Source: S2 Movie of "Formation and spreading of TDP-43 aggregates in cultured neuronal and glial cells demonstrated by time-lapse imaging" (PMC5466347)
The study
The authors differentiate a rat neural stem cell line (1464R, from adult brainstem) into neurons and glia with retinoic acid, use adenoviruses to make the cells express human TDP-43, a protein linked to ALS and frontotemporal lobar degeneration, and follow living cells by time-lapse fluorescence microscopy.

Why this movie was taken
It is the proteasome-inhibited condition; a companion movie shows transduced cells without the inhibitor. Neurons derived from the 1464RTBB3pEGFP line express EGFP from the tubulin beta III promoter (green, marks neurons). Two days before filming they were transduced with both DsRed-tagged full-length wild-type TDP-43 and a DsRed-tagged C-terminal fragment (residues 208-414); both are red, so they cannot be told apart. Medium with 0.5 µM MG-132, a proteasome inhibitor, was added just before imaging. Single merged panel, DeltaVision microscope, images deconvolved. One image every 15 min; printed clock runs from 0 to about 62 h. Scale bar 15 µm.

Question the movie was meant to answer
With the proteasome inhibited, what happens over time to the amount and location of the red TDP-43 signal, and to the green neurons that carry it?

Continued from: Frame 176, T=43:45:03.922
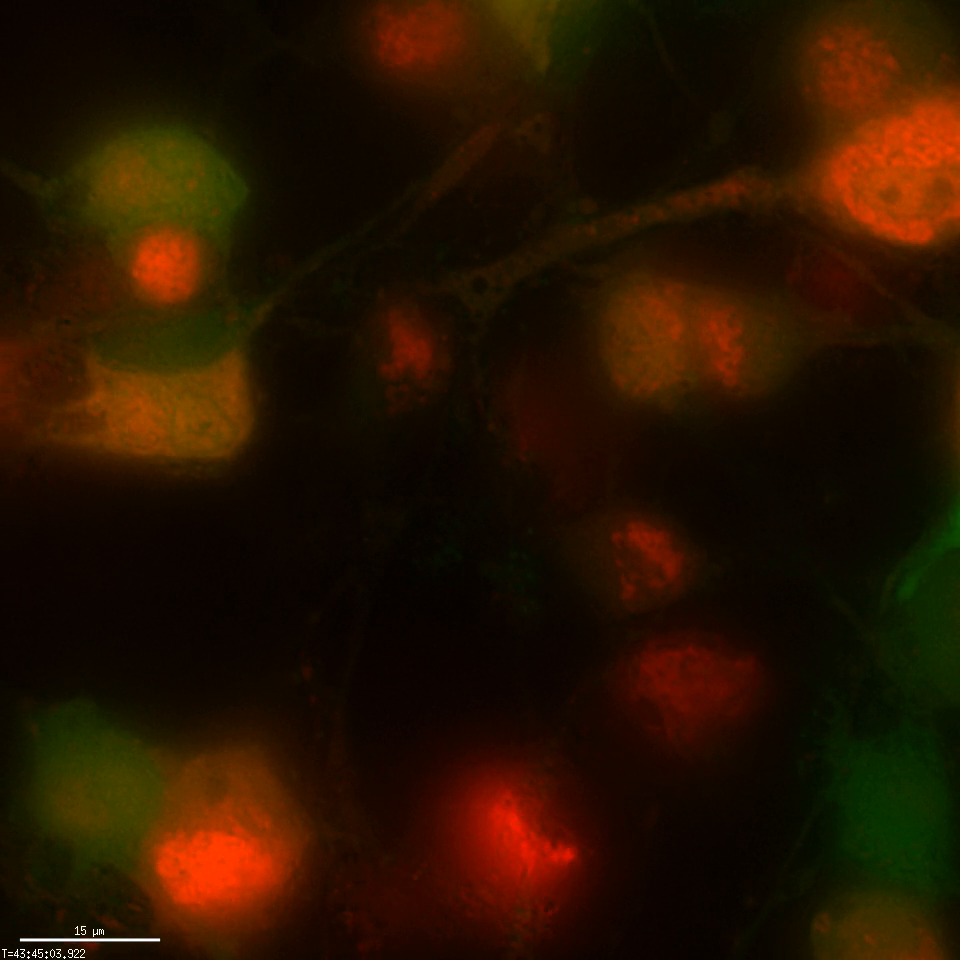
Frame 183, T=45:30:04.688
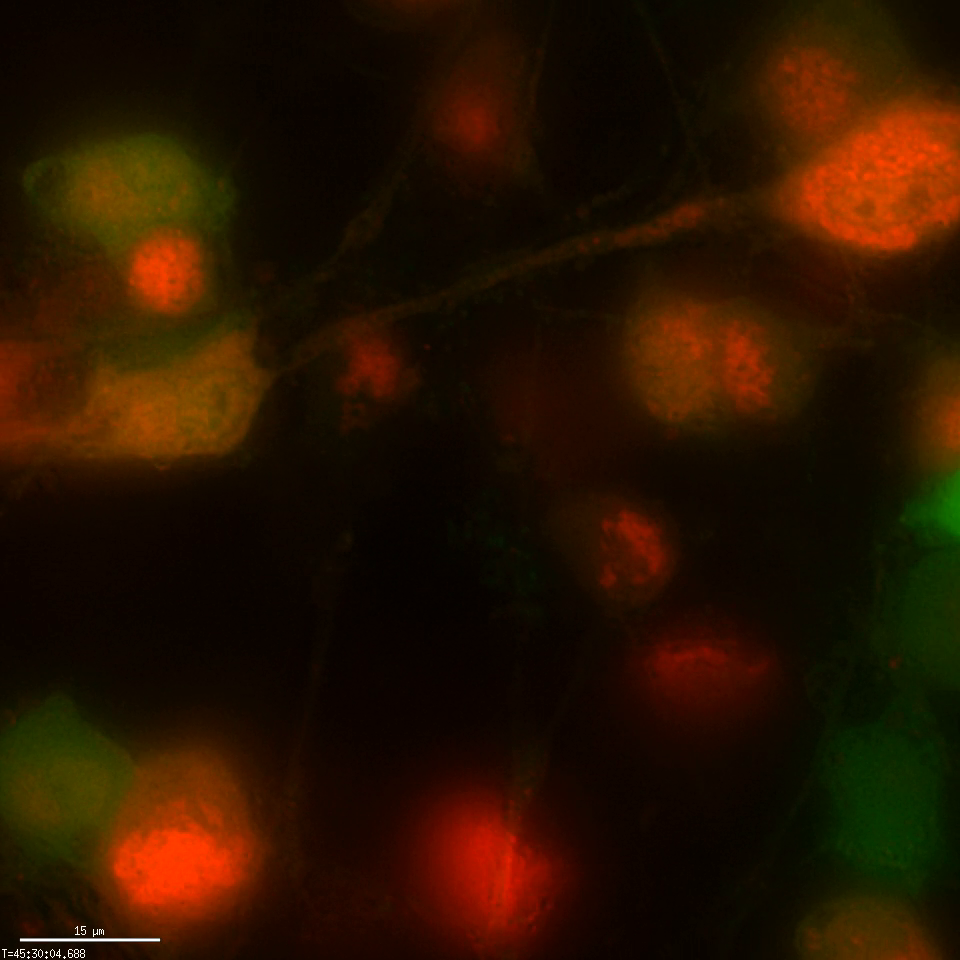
The surviving neurons keep rearranging under load rather than failing. The heavily loaded upper-right neuron now runs a process, straight and continuous, to the corner of the left-centre neuron. The link appears stepwise within about 45 minutes, so an existing branch probably shifted into focus or pulled taut, though rapid outgrowth is possible. The vacuole at its branch point is gone and TDP-43 still extends along the shaft, so my suggestion of early neurite damage now looks weak. The neuron's soma tapers toward the process, and the left-centre neuron's corner draws out to meet it, consistent with tension between them.

The lower-left neuron and its EGFP-rich companion reverse and drift back together by about 4 µm, roughly undoing their previous shift, with the TDP-43 cluster intact. A reversal fits passive pulling and release better than directed migration. The neuron that bordered the lost upper-left cell flattens and gains a vacuole-like cavity at its outer edge, a possible stress sign, but keeps its EGFP.

The dead neurons' remains change shape and blur but retain DsRed, so there is no clear sign of TDP-43 clearance.

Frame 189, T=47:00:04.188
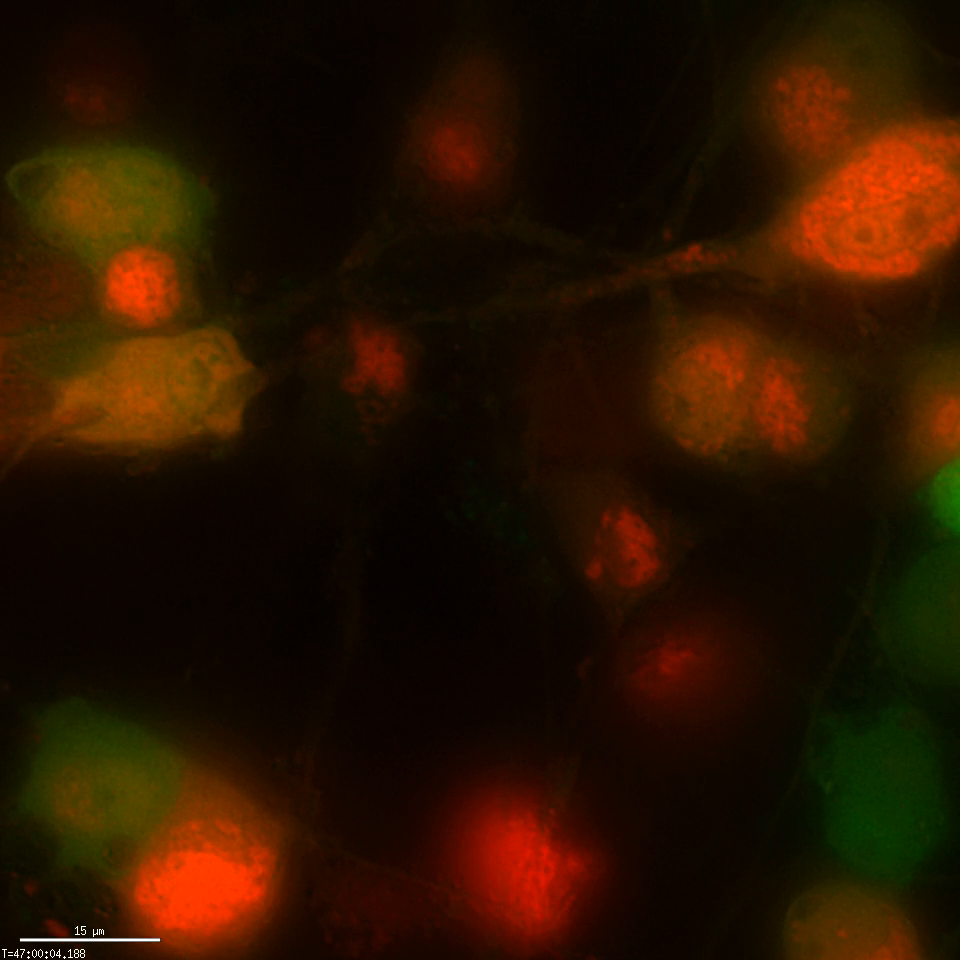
TDP-43 handling stays nearly steady here, while the left-centre neuron reshapes. Its drawn-out corner rounds up around a clear nucleus by 46:15, then pulls out again. By 47:00 its margin is scalloped and its nuclear outline folded, although EGFP and mostly diffuse TDP-43 remain. Cytoskeletal stress or changing adhesion could do this, and membrane integrity is probably not lost yet. The process meeting it dims within 15 minutes but stays faintly traceable, so last note's sudden link was probably a focus effect and its evidence for tension is weak.

In the heavily loaded upper-right neuron, a coarse TDP-43 network surrounds a nucleus that still holds diffuse protein and excludes it from the nucleolus. Focus makes this clearer, so it is not new nuclear import. The paired neurons keep juxtanuclear clusters, and granules persist in the upper-right process.

The lower-left pair, the paired neurons and the largest dead remnant all shift by 3 to 5 µm, while the small cluster-bearing cell between them barely moves. The network or substrate is therefore deforming unevenly, and no single cell need be migrating. EGFP is retained. The dead neighbour's DsRed remnant blurs and dims, by clearance or defocus, while the larger remnant stays bright.

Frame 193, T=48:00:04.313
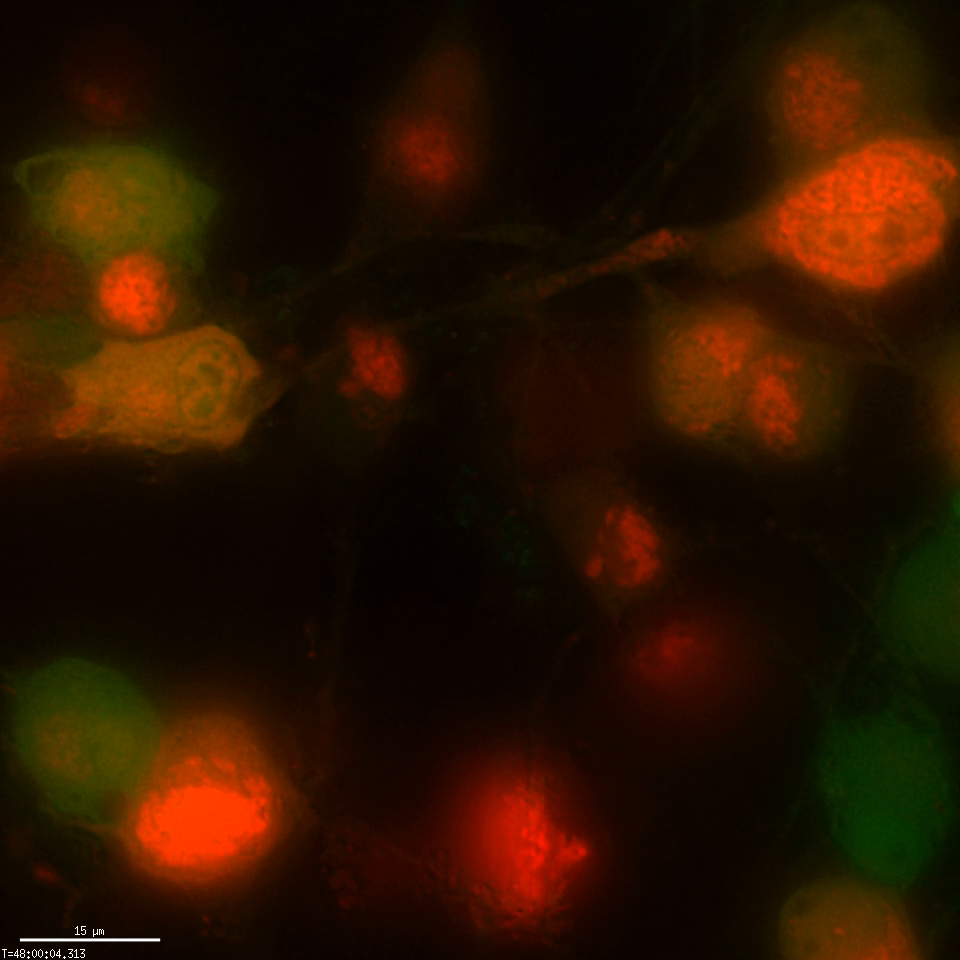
Surviving neurons keep moving and reshaping under load, and none of those in view loses its EGFP. The lower-left neuron and its EGFP-rich companion travel about 6 to 7 µm together toward the left-centre neuron, while the paired neurons move only about 1 µm, so stage drift is not the cause. The companion rounds up as they move, and a thin strand shows at the loaded neuron's outer side. Tension from neurites or substrate, or loosening adhesion, could explain this. The dense TDP-43 cluster travels intact, so it is probably anchored beside the nucleus.

The left-centre neuron smooths its scalloped margin, and its nucleus resolves into an oval with dark internal bodies, probably nucleoli. Its earlier folding was therefore at least partly reversible or a focus effect, and did not signal imminent death.

The upper-right neuron shifts about 2 µm toward its process and the granules there shift with it, so their displacement is not clear evidence of axonal transport. The largest dead remnant regains sharp lobes, supporting defocus over TDP-43 dissolution.

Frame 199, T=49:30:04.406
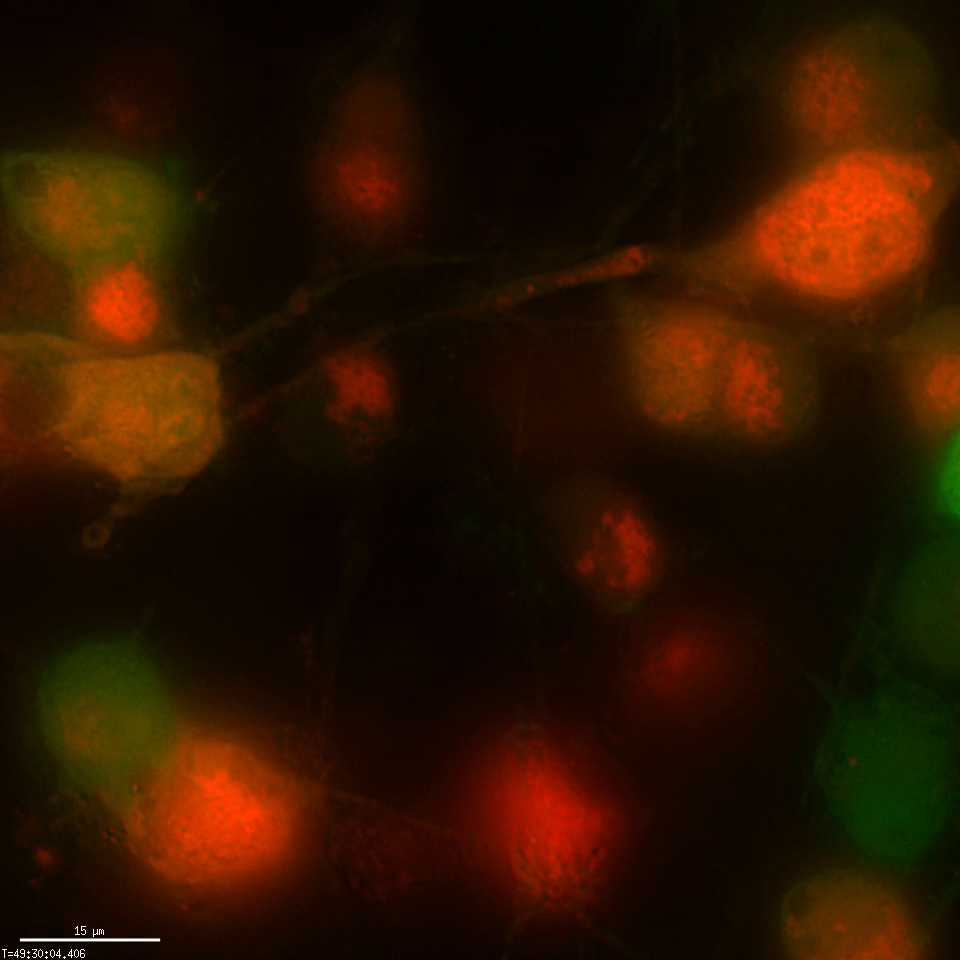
The left-centre neuron is remodelling its edge while still handling mostly diffuse TDP-43. It pulls in its drawn-out corner and broadens over the interval, and by 49:30 a thin stalk with a hollow, ring-like tip hangs from its lower margin. That could be a retracting neurite ending in a swollen bulb, or a membrane bleb, and focus may have helped reveal it. The soma keeps EGFP, so its membrane is probably intact. Two fine neurites now reach this cell, and one traces back to the granule-bearing process of the upper-right neuron, so that contact probably persisted while out of focus.

The loaded lower-left neuron and its companion keep shifting together, and its TDP-43 cluster becomes a smooth glow. The nearby dead remnant blurs too, so this looks more like defocus than dissolving aggregates. The DsRed-positive cell near the top centre travels about 7 µm, well beyond the 2 µm shift of most neighbours, so it may be migrating despite its deposit.

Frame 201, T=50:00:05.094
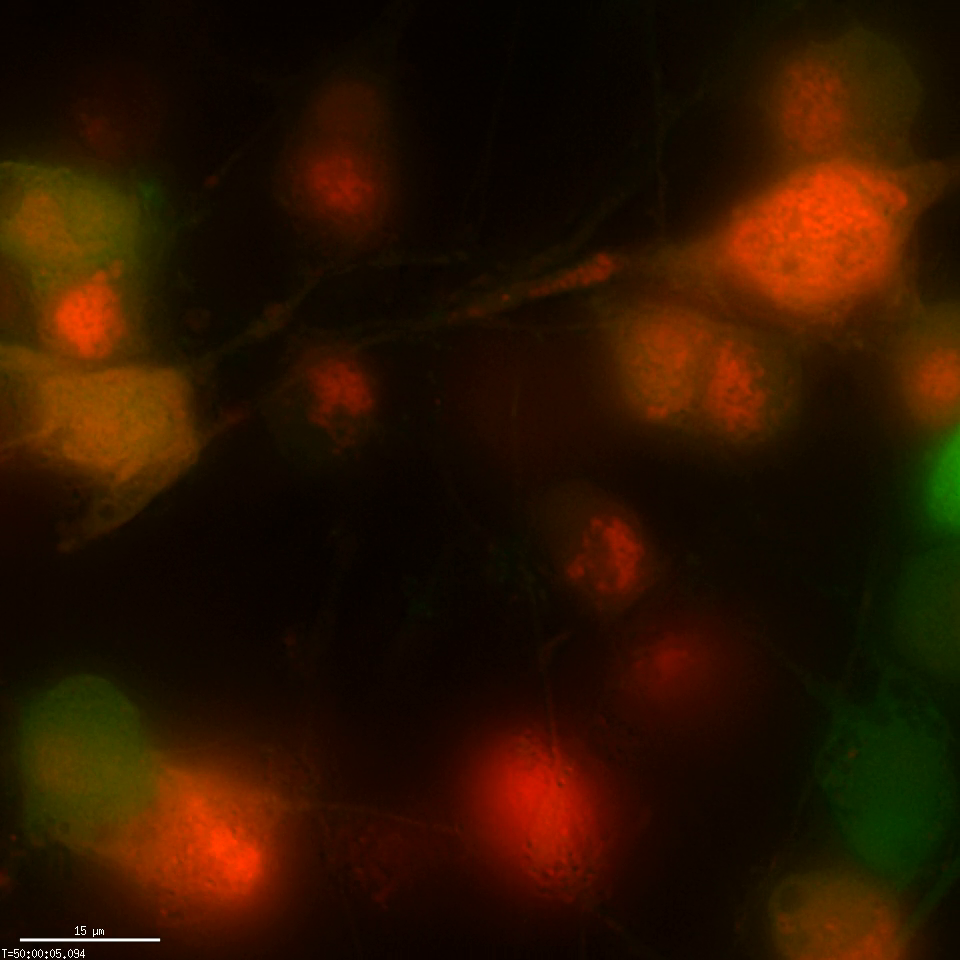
The surviving neurons keep deforming and moving together, with no new death and little change in total TDP-43. The left-centre neuron's thin stalk widens by 49:45 and by 50:00 is a broad, tapering veil with small holes, drawn to a point. This favours a process or adherent membrane sheet spreading or being stretched over my earlier retracting neurite or bleb, though changing focus may contribute. EGFP stays in the soma, so its membrane is probably intact.

The neurons linked by the granule-bearing process shift about 3 µm the same way, while the right-hand EGFP neurons and the large dead remnant move much less. Unequal displacement argues against stage drift alone and fits tension through a shared neurite or cell network. The top-centre cell now moves with this group, so independent migration gains no support.

The lower-left neuron's TDP-43 resolves again into a dense mass at one side of the soma, confirming that its smooth glow was mostly defocus, not dissolution.

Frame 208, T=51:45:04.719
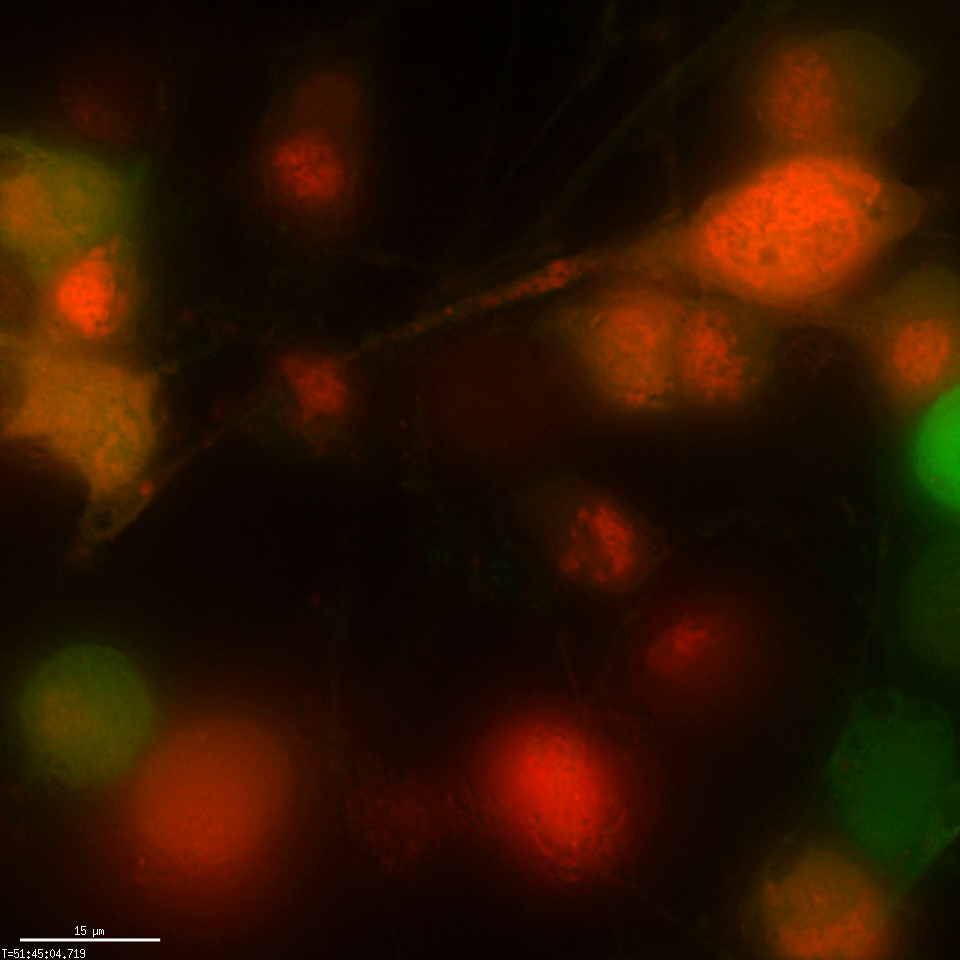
The most heavily loaded survivor, the lower-left neuron, now appears to be failing. It rounds and swells by about 51:00 with its TDP-43 deposit still distinct; the deposit then fades, leaving by 51:45 a large, smooth DsRed sphere with apparently less EGFP. Swelling with falling EGFP fits failing volume control and a membrane starting to leak, as in the earlier deaths. The cell may also be lifting off, so the smooth glow is probably defocus rather than TDP-43 dissolving. Its companion rounds into a separate sphere but keeps EGFP, so their contact may be loosening.

The upper-right neuron, its granule-bearing process and the paired neurons move another 3 to 4 µm toward the left-centre neuron, whose near edge pulls back about 4 µm. The process now runs nearly straight to that cell's drawn-out tip, with a TDP-43 granule at the junction, which strengthens the case for tension through a shared neurite. Small vacuoles appear at the upper-right soma's trailing edge from about 51:15, possibly early stress, but TDP-43 and EGFP are retained.

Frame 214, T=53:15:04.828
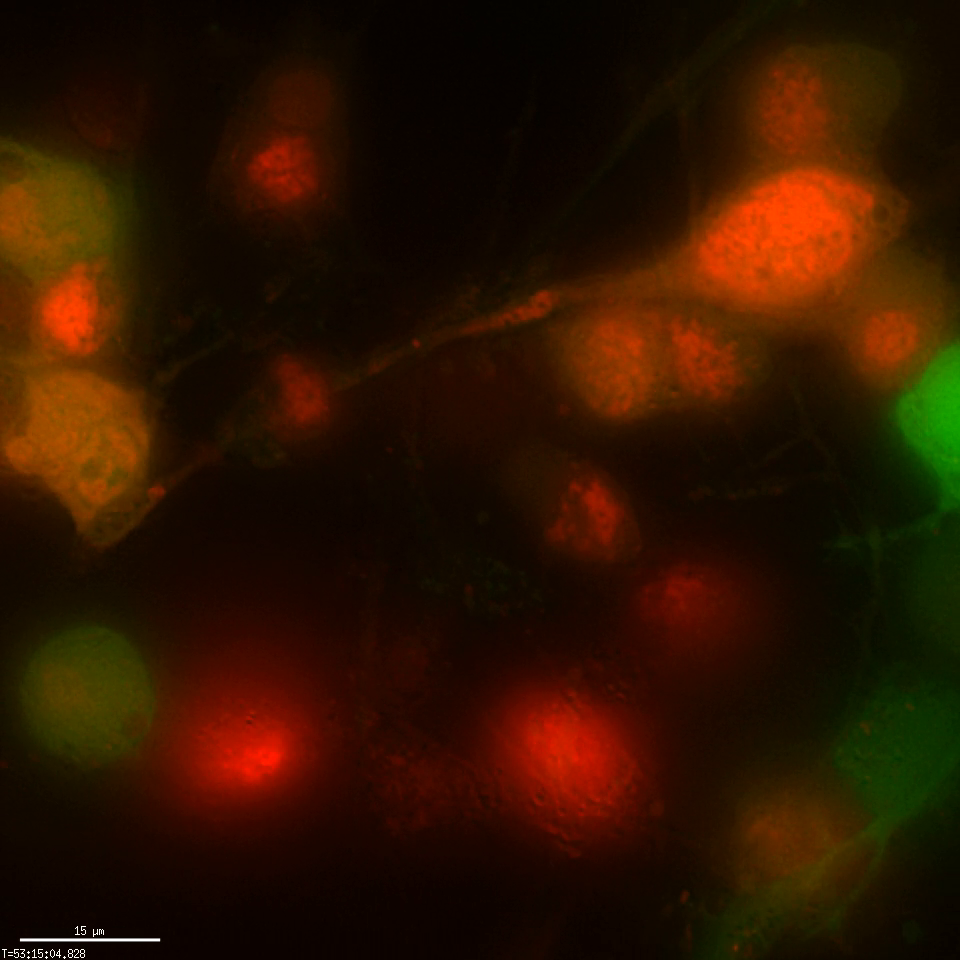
The lower-left neuron has now died, the second heavily loaded cell to do so. Its swollen soma loses the remaining EGFP between 51:45 and 52:30, and its smooth DsRed glow dims before a compact, lobed mass comes into view. Soluble EGFP, and probably some diffuse TDP-43, leaked through a ruptured membrane, while aggregated or vesicle-held TDP-43 stayed behind. The deposit's reappearance confirms that its earlier fading was not dissolution. Its rounded companion keeps EGFP, so the death did not immediately take its neighbour.

The left-centre neuron shortens its drawn-out tip and shows several small cavities, possibly stress vacuoles, but retains EGFP and contact with the granule-bearing process. The upper-right soma also survives, its trailing-edge vacuole now distinct.

At lower right, a double-positive neuron shifts and blurs after 52:45, dimming as EGFP-bearing processes appear around it. EGFP processes also appear near the right edge, so a focus or substrate shift is likelier than rapid outgrowth; that neuron's fate is open.

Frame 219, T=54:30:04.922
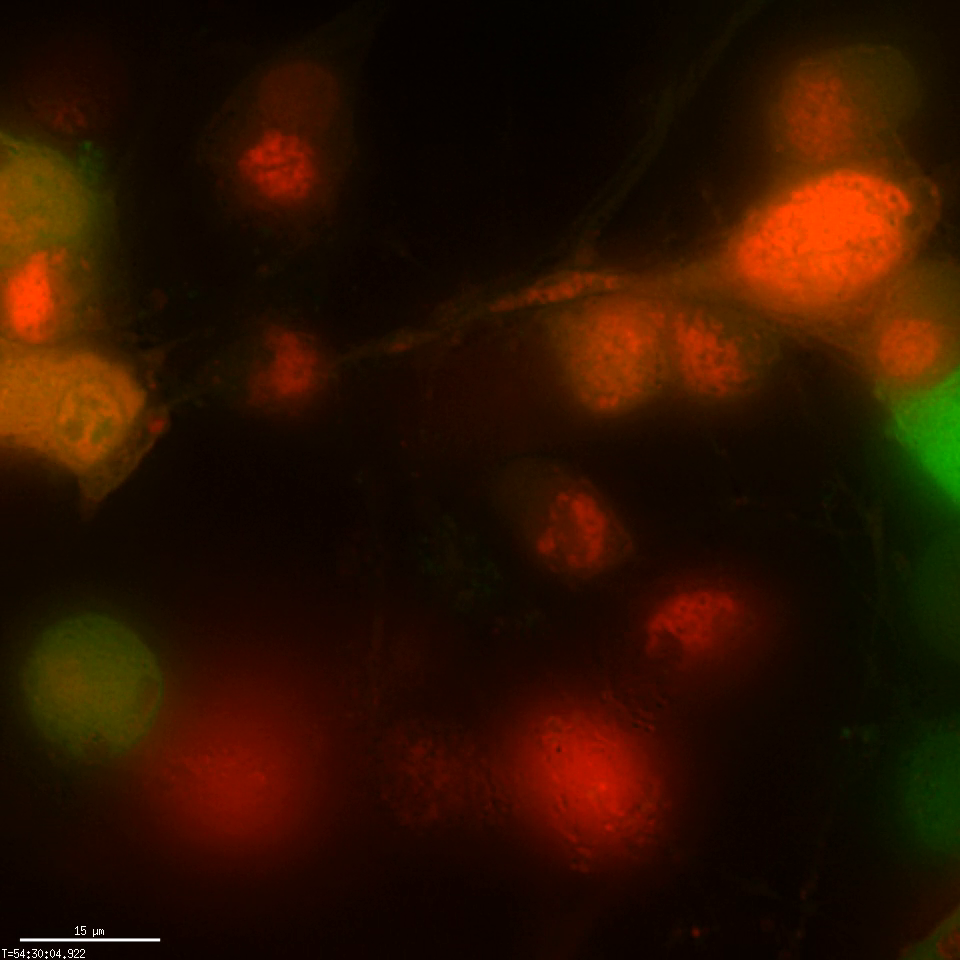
The mechanical state of the network has changed: neurons that were drawing together now pull apart. The upper-right neuron moves back about 4 µm, mostly after 54:00, while the paired neurons beside it stay put. After 54:15 the left-centre neuron and its loaded neighbour above shift about 5 µm the other way. The granule-bearing process moves with its soma and its far end still traces to the left-centre cell, so contact probably holds while attachments elsewhere tighten or let go.

The bright EGFP neuron at the right edge loses its fine branches by 53:30, shows a thick lobe that blunts by 53:45, and takes it in by 54:00, as expected of neurite retraction. At the same time the lower-right EGFP processes withdraw to the corner. The double-positive neuron there vanishes with them, probably dragged out of view, though death is possible.

TDP-43 clusters persist in survivors, and no cell visibly dies. The lower-left remnant blurs, probably from defocus, while its rounded companion keeps EGFP.

